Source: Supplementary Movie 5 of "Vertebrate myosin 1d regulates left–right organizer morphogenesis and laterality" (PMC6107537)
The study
The authors study Kupffer's vesicle (KV), the zebrafish left-right organizer, a lumen enclosed by epithelial cells. They make mutants in myosin 1d (myo1d), an actin-based motor, and image KV cells in living embryos with and without it.

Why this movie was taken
It is the control, a Tg(dusp6:GFP-MA) embryo without the myo1d mutation, at about the 3-somite stage; the next movie shows a maternal-zygotic myo1d mutant. The transgene labels KV cell membranes with GFP. The authors call the rounded, membrane-outlined bodies inside the cells vacuoles, because they are larger than endocytic or ER-derived vesicles. Confocal, single panel, apparently shown in inverted grey, so that stronger GFP signal is darker. The printed clock runs from 0.00 to 19.00 min over 20 frames, so about 1 min apart. There is a scale bar, but its length is not given for this movie; the orientation of the embryo is not stated.

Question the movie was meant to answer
In a normal embryo, what do the vacuoles in the KV epithelial cells do over time, and do the cells and the lumen change?

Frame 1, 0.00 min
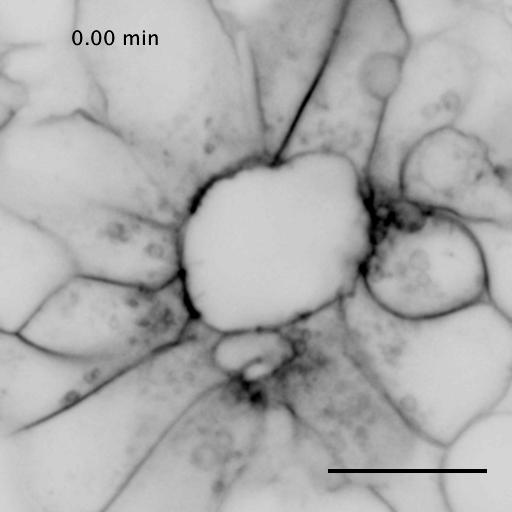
Kupffer's vesicle is a ring of epithelial cells around a fluid-filled lumen, and here the lumen is already single and open. The cells radiate around it like a rosette, many tapering toward the lumen, with lateral membranes converging on its border. The membrane-anchored GFP is strongest in patches along this apical border, where membrane is probably folded or densely packed, or where junctions and vesicles crowd together.

In other work, the lumen expands as CFTR-driven chloride secretion draws in water, and motile cilia then stir the fluid to set left-right asymmetry; cilia are not labelled here. Growth needs new apical membrane as well as fluid, and vacuoles that reach the surface and fuse could supply both. Myo1d, an actin-based motor, might help move them there, so this control shows the normal behaviour.

At this moment, small membrane-ringed bodies are scattered through the cytoplasm, with clusters just behind the apical surface in some cells. One much larger compartment lies directly against the lumen, still separated from it by membrane, with a smaller rounded profile inside or folded into it. It is probably a vacuole near delivery, but a single optical section cannot exclude a side pocket of the lumen or membrane being taken inward.

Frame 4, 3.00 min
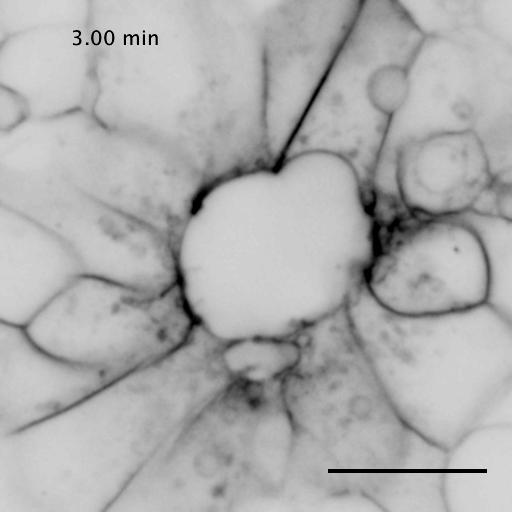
The large vacuole remains docked against the lumen without opening into it, but it appears to absorb a small vacuole on its flank. A ring pressed against its side at 0 min becomes a lobe of it at 1 min as the wall between them fades, and by 2 min one smooth membrane encloses both. Vacuoles may therefore enlarge by fusing with each other before delivery, although a lobe tilting into the section could look similar. A second small ring stays separate beside it.

The vacuole then flattens slightly, and the smaller profile inside it opens out, leaving a short ridge at its base. That profile was therefore more likely an infolding or partly joined lobe than a separate enclosed vesicle.

The lumen changes little in overall size, but it bulges more deeply into one cell, whose thin apical membrane curves outward beside a sharper notch at the neighbouring junction. Luminal pressure could stretch this softer surface while the junction resists; local apical relaxation would look similar. The small vacuoles shift within minutes, and several rings in cells beside the lumen have faded or gone, which could mean transport, fusion or simply leaving the optical section.

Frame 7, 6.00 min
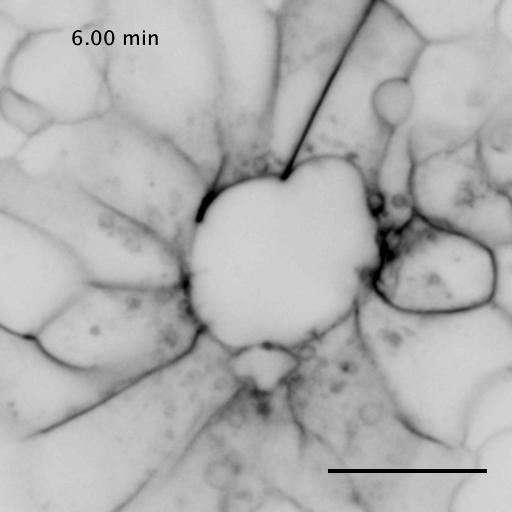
The docked vacuole is changing shape without emptying: it has narrowed along the apical surface and deepened away from the lumen, its base drawn to a point and the ridge inside gone. Membrane still closes it off from the lumen, so no delivery is visible yet. Cortical tension or pulling at its base, where a dense membrane body persists, could produce this remodelling, as could squeezing by neighbouring cells.

Some of the dense apical GFP has resolved into separate structures: part is a lateral membrane meeting the lumen, while small rings lie just behind a thinner apical membrane nearby. At the opposite border, a distinct ring sits against the lumen. This supports both crowded vacuoles and convergent junctions as sources of the signal.

The lumen keeps about the same size and its bulge remains, so there is no measurable expansion over these minutes. Several outer cells change outline together after 5 min, suggesting a focal shift, so vacuoles that vanish there need not have fused.

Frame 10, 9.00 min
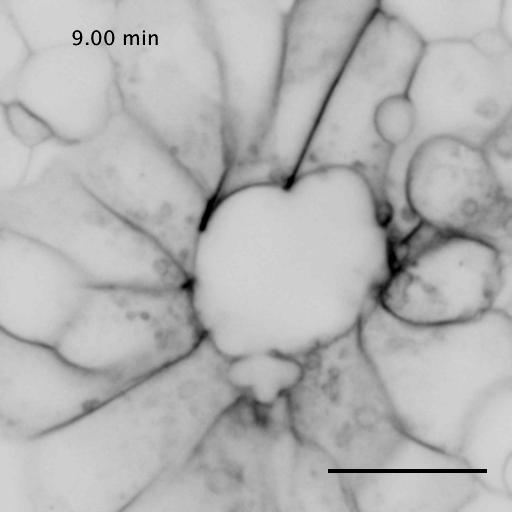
The vacuoles keep reshaping and shifting near the apical surface, but none visibly empties into the lumen. The docked vacuole has widened again beneath the apical membrane, with rounded side lobes above a narrow base. This reversal of its earlier narrowing argues against steady collapse and suggests a compliant compartment whose shape depends on shifting cortical or neighbour forces. The middle of the membrane dividing it from the lumen is thinning: it is much fainter by 8 to 9 min than at 6 min, while the septum on either side stays dense. A faint line still crosses the gap, so no opening is resolved.

Smaller bodies persist too. One apical ring stays pressed against the lumen throughout, becoming more tapered, so contact alone need not lead to rapid fusion. Beside the junctional notch, a ring that is distinct at 7 min blurs in place by 9 min, and the small ring on the docked vacuole's flank blurs as well. Faint bodies remain at both sites, so movement out of the section is likelier than fusion.

A neighbouring outer cell becomes rounder, and the strongly labelled cell shows branched internal membrane near its apex. Changing focus probably contributes to both. The lumen drifts with the tissue without clear enlargement.

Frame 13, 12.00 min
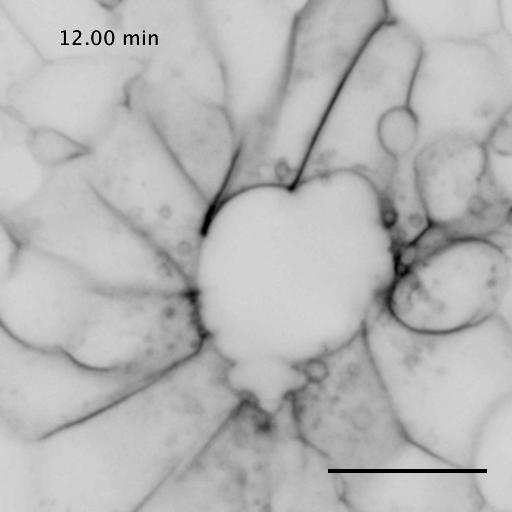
The docked vacuole now appears to be joining the lumen. The membrane between them disappears first at its middle, nearly gone at 10 min, and then outward: the dense stubs on either side shorten until, at 12 min, the two spaces look continuous across a broad mouth. Neighbouring lateral membrane dims only slightly over these minutes, so bleaching does not explain the loss. The vacuole keeps its side lobes and pointed base, so this is opening without collapse. Probably the septum has fused and its membrane is being absorbed into the apical surface, although a tilted septum, or a side pocket reopening, could look similar in one section. The lumen shows no clear enlargement beyond the added pocket.

Smaller vacuoles stay at the apical surface meanwhile. The rings beside the opening vacuole and next to the notched junction sharpen again by 10 min where faint bodies lay at 9 min, and both remain at 12 min; they are probably the same vacuoles back in focus rather than new arrivals. On the opposite border, one cell's apical membrane becomes denser and beaded, with small bodies gathering behind it, consistent with vesicle delivery or local membrane folding. The long-lived apical ring stays unfused, so docking times differ widely. Reshaped outer cells again suggest some focal drift.

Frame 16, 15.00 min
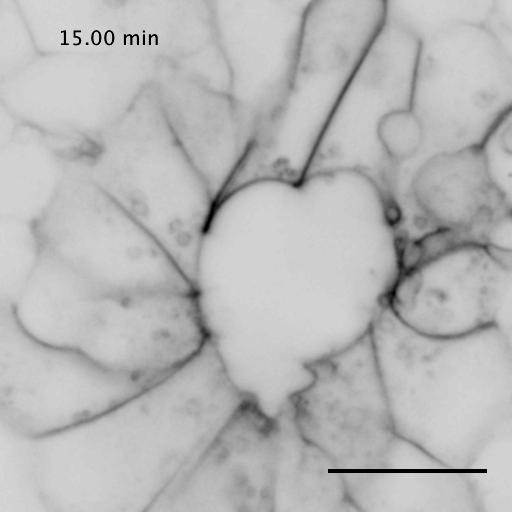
The lumen is absorbing the opened vacuole into its own outline, which strengthens the fusion reading: no septum returns through 15 min, and the pocket's shoulder on one side smooths into a continuous apical wall. The opposite side still folds sharply and the base stays pointed. Probably luminal pressure and cortical tension are unfolding the added membrane, with resistance where neighbouring cells or junctions hold it. A side pocket widening would look similar.

The small vacuole beside this mouth does not follow it. It is a round ring at 13 min and tapers toward the pocket at 14 min; at 15 min only an arc of its outline remains in view. The pocket's wall stays continuous in front of it, so a vacuole slipping partly out of the section is likelier than one opening.

Elsewhere, several small rings now cluster at the notched junction, while the beaded apical border across the lumen thins and loses bodies behind it, through fusion, movement or focus. The long-lived apical ring remains closed. Apart from the pocket, the lumen has not clearly grown.

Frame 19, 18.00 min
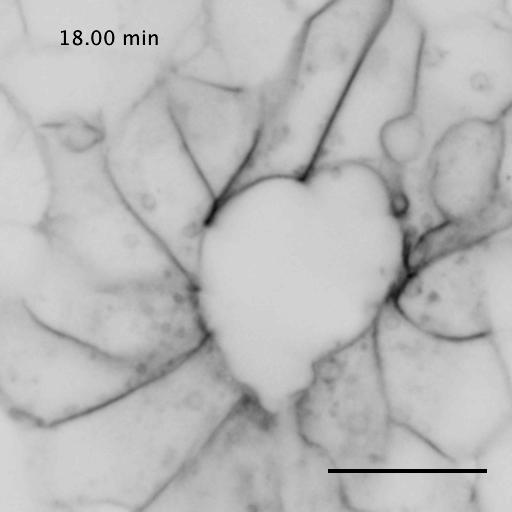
The lumen is smoothing the opened vacuole into its own wall. The fold that stuck out beside the mouth flattens by 16 to 17 min, the pointed base grows shallower, and the pocket becomes a blunt taper by 18 min. Luminal pressure or cortical tension probably unfolds the added membrane, perhaps with some retrieved by endocytosis, which this label would not distinguish. The rest of the lumen now spreads too: its section away from the pocket gains about 5% over these three minutes, after staying nearly constant until the pocket opened. Fluid entry would do this, but so would a small focal shift through a curved lumen.

The small vacuole beside that fold is a distinct closed ring at 16 and 17 min, and only its outline weakens by 18 min, so it has stayed docked without fusing.

The cluster at the notched junction disperses by 18 min, while small bodies gather again behind the opposite apical border, consistent with continuing vacuole traffic, though drift in focus could contribute. The long-lived apical ring still remains closed. An outer cell's changed, sharper outline probably owes much to such drift.

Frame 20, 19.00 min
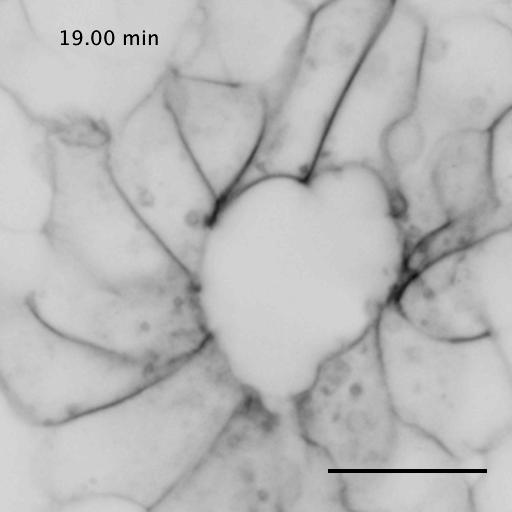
The lumen finishes the movie still rounding its wall around the opened vacuole: the remaining step beside the mouth smooths into the apical border and the base stays blunt, with no septum returning. That persistence favours lasting incorporation over a transient opening. The lumen does not grow further in this last minute, but its section is now about a quarter larger than at the start. Most of the gain lies at the opened pocket, so one large delivery can add visibly to the lumen within 19 min, at least in this plane.

The epithelial cells still hold many small vacuoles. The cell flanking the pocket now contains several distinct bodies around where the closed ring lay, and a ring already near the apical junction across the lumen at 18 min sharpens beside it. The long-lived apical ring blurs and its inner space looks smaller, yet no opening is resolved. A large outer profile fades at the same time, so a focal shift probably explains much of this.

In this control, then, vacuoles reach the apical surface and wait for varied times, and one large one probably fuses. Whether myo1d drives that transport needs the mutant comparison.

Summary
Kupffer's vesicle encloses a single fluid-filled lumen within an epithelium whose cells carry vacuoles in their cytoplasm and near the apical surface. CFTR-dependent fluid secretion drives lumen growth in other work (PMC10212091, PMC5800858); fusing vacuoles could add both membrane and fluid. Here a large compartment lay against the lumen at 0 min, with membrane still between them. Within 2 min it seemed to absorb a small vacuole on its flank, then changed shape repeatedly through 9 min without emptying. The dividing membrane thinned at its middle from about 8 min and was lost outward from there, and by 12 min the two spaces looked continuous. From 15 to 19 min the pocket's folds smoothed into the lumen wall, probably under luminal pressure or cortical tension.

Smaller vacuoles gathered near the apical surface, and several blurred and sharpened again in place, but none was seen to open into the lumen. Neighbouring cells changed outline, partly through focal drift. End to end, the lumen section grew by about a quarter, mostly at the added pocket. The rest of its wall stayed nearly constant until about 13 min and then spread by about 8%, which fluid entry or a focal shift could explain.

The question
Partly answered. In this normal embryo, vacuoles shift, reshape and sit at the apical surface for very different times; one large compartment probably fuses with the lumen. The 0 and 6 min frames show it closed, 12 min shows it open, and 15 and 19 min show its incorporation. The lumen changes from roundish to notched and tapered as its section enlarges. The cells keep small vacuoles to the end. A single section cannot prove that the compartment was intracellular, measure lumen volume, or follow small vacuoles to fusion. The movie does not test myo1d; that needs the mutant, ideally with several embryos of each genotype.

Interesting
1. The merging compartment sits where several cells converge, and its base points between their lateral membranes. It might be a small intercellular lumen coalescing with the main one, rather than a vacuole. I am unsure. Volumetric imaging with ZO-1, mosaic membrane labelling and an extracellular dye would distinguish them.

2. One densely labelled ring stays beside the lumen from about 4 to 19 min without visibly opening, while the large compartment merges. Docking and fusion may be separately controlled, perhaps by cortical actin or fusion machinery. The persistence is fairly clear; the cause is a guess. Imaging actin and Rab11 together, then acutely perturbing actin, would test it.

3. A rounded compartment lies along a lateral membrane away from the lumen throughout; from about 15 min one side of its outline runs smoothly into that membrane. It could be trapped intercellular fluid, a protrusion from a neighbouring cell, or a vacuole joining the lateral surface. Confidence is low. Single-cell labelling and an extracellular dye, imaged in volume, could identify it.

